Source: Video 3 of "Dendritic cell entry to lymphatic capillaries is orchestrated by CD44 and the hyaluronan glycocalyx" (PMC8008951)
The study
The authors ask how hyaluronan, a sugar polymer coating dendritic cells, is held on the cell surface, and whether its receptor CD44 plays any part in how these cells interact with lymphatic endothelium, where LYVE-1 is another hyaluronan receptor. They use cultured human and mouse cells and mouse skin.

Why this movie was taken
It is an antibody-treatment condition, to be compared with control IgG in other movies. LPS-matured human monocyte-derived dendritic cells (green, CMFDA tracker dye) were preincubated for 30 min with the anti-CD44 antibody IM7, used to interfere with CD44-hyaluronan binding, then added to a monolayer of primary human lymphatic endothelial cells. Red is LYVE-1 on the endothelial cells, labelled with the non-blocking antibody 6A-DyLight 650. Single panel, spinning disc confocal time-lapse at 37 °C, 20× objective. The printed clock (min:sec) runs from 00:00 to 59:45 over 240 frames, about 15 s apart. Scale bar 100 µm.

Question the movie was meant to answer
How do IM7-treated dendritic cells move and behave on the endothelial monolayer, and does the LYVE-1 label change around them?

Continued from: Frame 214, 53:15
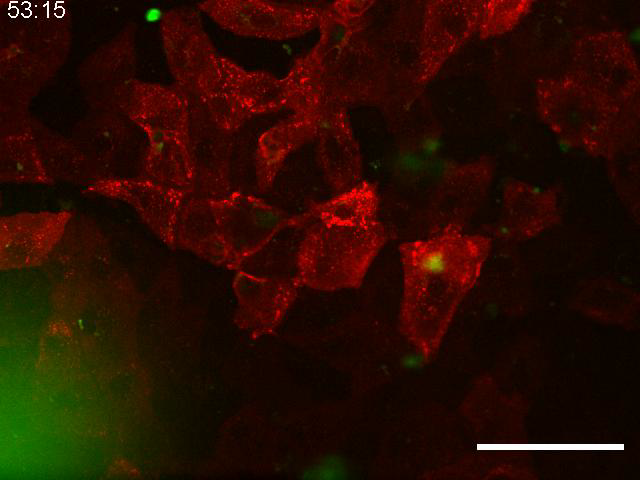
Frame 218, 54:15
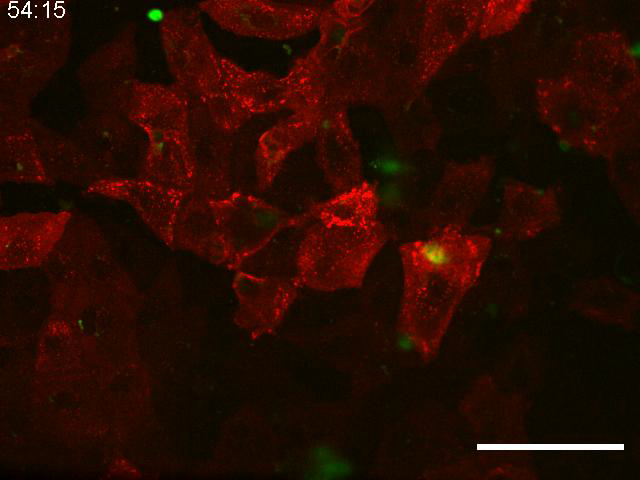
The floating dendritic-cell clump keeps rocking beside the left-hand endothelium: its glow almost vanishes by 53:30, returns at 53:45 and is gone by 54:00. Only movement in the medium is likely to produce such fast cycling. The LYVE-1 patch beneath re-emerges with the same speckles and dark, nucleus-like ovals, and the CMFDA-positive fragment stays put, so the endothelium shows no lasting response.

The upper pair moves some 25–30 µm back toward the LYVE-1-positive junction, mostly between 53:30 and 54:00. That is faster than the crawling seen here, so these blurred cells are probably loosely attached or drifting, and their earlier stillness was weak evidence of adhesion. The cell at the pointed end instead advances steadily about 14 µm up the flank, a pace compatible with crawling along the endothelial edge.

The dendritic cell on the strongly LYVE-1-positive endothelial cell brightens while compact, then broadens as it shifts about 7 µm toward the upper margin. This fits renewed protrusion after contraction; no LYVE-1 ring forms.

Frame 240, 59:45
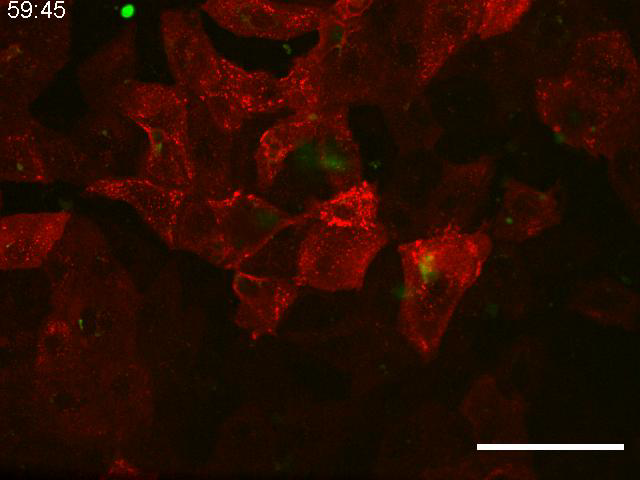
IM7-treated dendritic cells are still crawling and reshaping as the hour ends. The cell that had been at the pointed end climbs steadily along the flank of the strongly LYVE-1-positive endothelial cell, covering about 35 µm at roughly 6 µm/min. This sustained edge-following supports crawling more strongly than my earlier suggestion of loose attachment.

The dendritic cell above it stretches along the upper margin by 55:15, dims by 57:00, and is compact further inward from 58:00 to 58:45. It then elongates again, ending only about 10 µm from its start. This probably reflects repeated protrusion and contraction, with small height changes possible.

The upper pair shifts some 30 µm onto LYVE-1-positive endothelium, mostly between 55:15 and 56:00, then pauses before edging further inward. It stays blurred, so firm adhesion is unproven. A rounded, sharply focused dendritic cell near the upper field edge moves about 20 µm across a LYVE-1-poor strip, mostly after 56:15, without spreading, so firm, spread adhesion is not evident there either.

LYVE-1 speckles and clumps largely keep their pattern, with no ring around any dendritic cell. Motility therefore persists after IM7 without visible receptor recruitment at this resolution, but whether IM7 matters requires the IgG control.

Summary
Mature dendritic cells leave tissue through lymphatic endothelium. Earlier work showed that LYVE-1 there can grip their hyaluronan coat and gather beneath them in rings or cups (PMC8393520). In this movie, IM7-treated cells remained motile for the hour. One moved at about 13 µm/min between 02:00 and 04:45, going out of focus as it turned, so crawling and drift are hard to separate. Another climbed an endothelial flank at about 6 µm/min after 54:15, the clearest crawling. A cell on a strongly LYVE-1-positive endothelial cell alternated between lobed and compact shapes, probably through protrusion and cortical contraction. It left around 47:30–48:30, returned by 50:15–51:30, and ended only about 10 µm from where it began.

Other contacts were looser. A large cluster left mostly between 07:15 and 08:30, and blurred groups moved in bursts. A small CMFDA-labelled body reached a LYVE-1-positive margin by about 31:15 and stayed, without raising LYVE-1. From 44:45 to 54:00, a clump probably floating in the medium came and went over the left-hand endothelium and left no visible mark. Endothelial LYVE-1 kept its cell-to-cell pattern while slowly dimming. I saw no ring around a dendritic cell and no clear crossing.

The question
IM7-treated dendritic cells crawl, reverse and reshape locally, while others are loosely attached or floating, and LYVE-1 does not visibly change around them. The best case is the cell on the strongly positive endothelial cell: when it moved off the dense LYVE-1 patch by 12:15, the patch stayed put and did not recover later when the cell returned. From about 20 minutes on, LYVE-1 under that cell matched the same surface uncovered. In the paper's IgG movie, by contrast, LYVE-1 more than doubles at several dendritic cells and can persist for tens of minutes. The movie with another CD44 antibody, BRIC235, shows no comparable LYVE-1 build-up. This fits CD44-hyaluronan binding being needed for recruitment. However, it is one field per treatment, with fewer sharply focused cells than under IgG and no test of CD44 blockade here. Small or brief recruitment could be missed at 20×, especially in the first minutes on the brightest cell, where the LYVE-1 label is partly saturated.

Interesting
First, one dendritic cell returned to a strongly LYVE-1-positive endothelial cell and another followed its edge. This could reflect receptor density, edge shape or matrix. Confidence in the paths is moderate, but low for preference, with so few cells. Track many cells on mixed LYVE-1-high and LYVE-1-silenced monolayers, with and without hyaluronidase.

Second, LYVE-1 becomes slightly more clumpy and about 10% dimmer by the end, even where no dendritic cell is seen. The IgG and BRIC235 movies show a similar rise in clumpiness and some dimming, so IM7 is unlikely to be the cause. Antibody-driven clustering, internalization, shedding or bleaching could explain it; confidence is moderate for the change and low for its cause. Compare endothelium alone, monovalent label and surface-only staining.

Third, dendritic cells grouped at 00:00, and one cluster left together, so cell–cell cohesion may exceed endothelial grip. Blurred groups also appear with IgG, so IM7 need not link the cells. Confidence is moderate for clustering and low for mechanism; compare IgG, whole IM7 and Fab fragments under gentle flow.

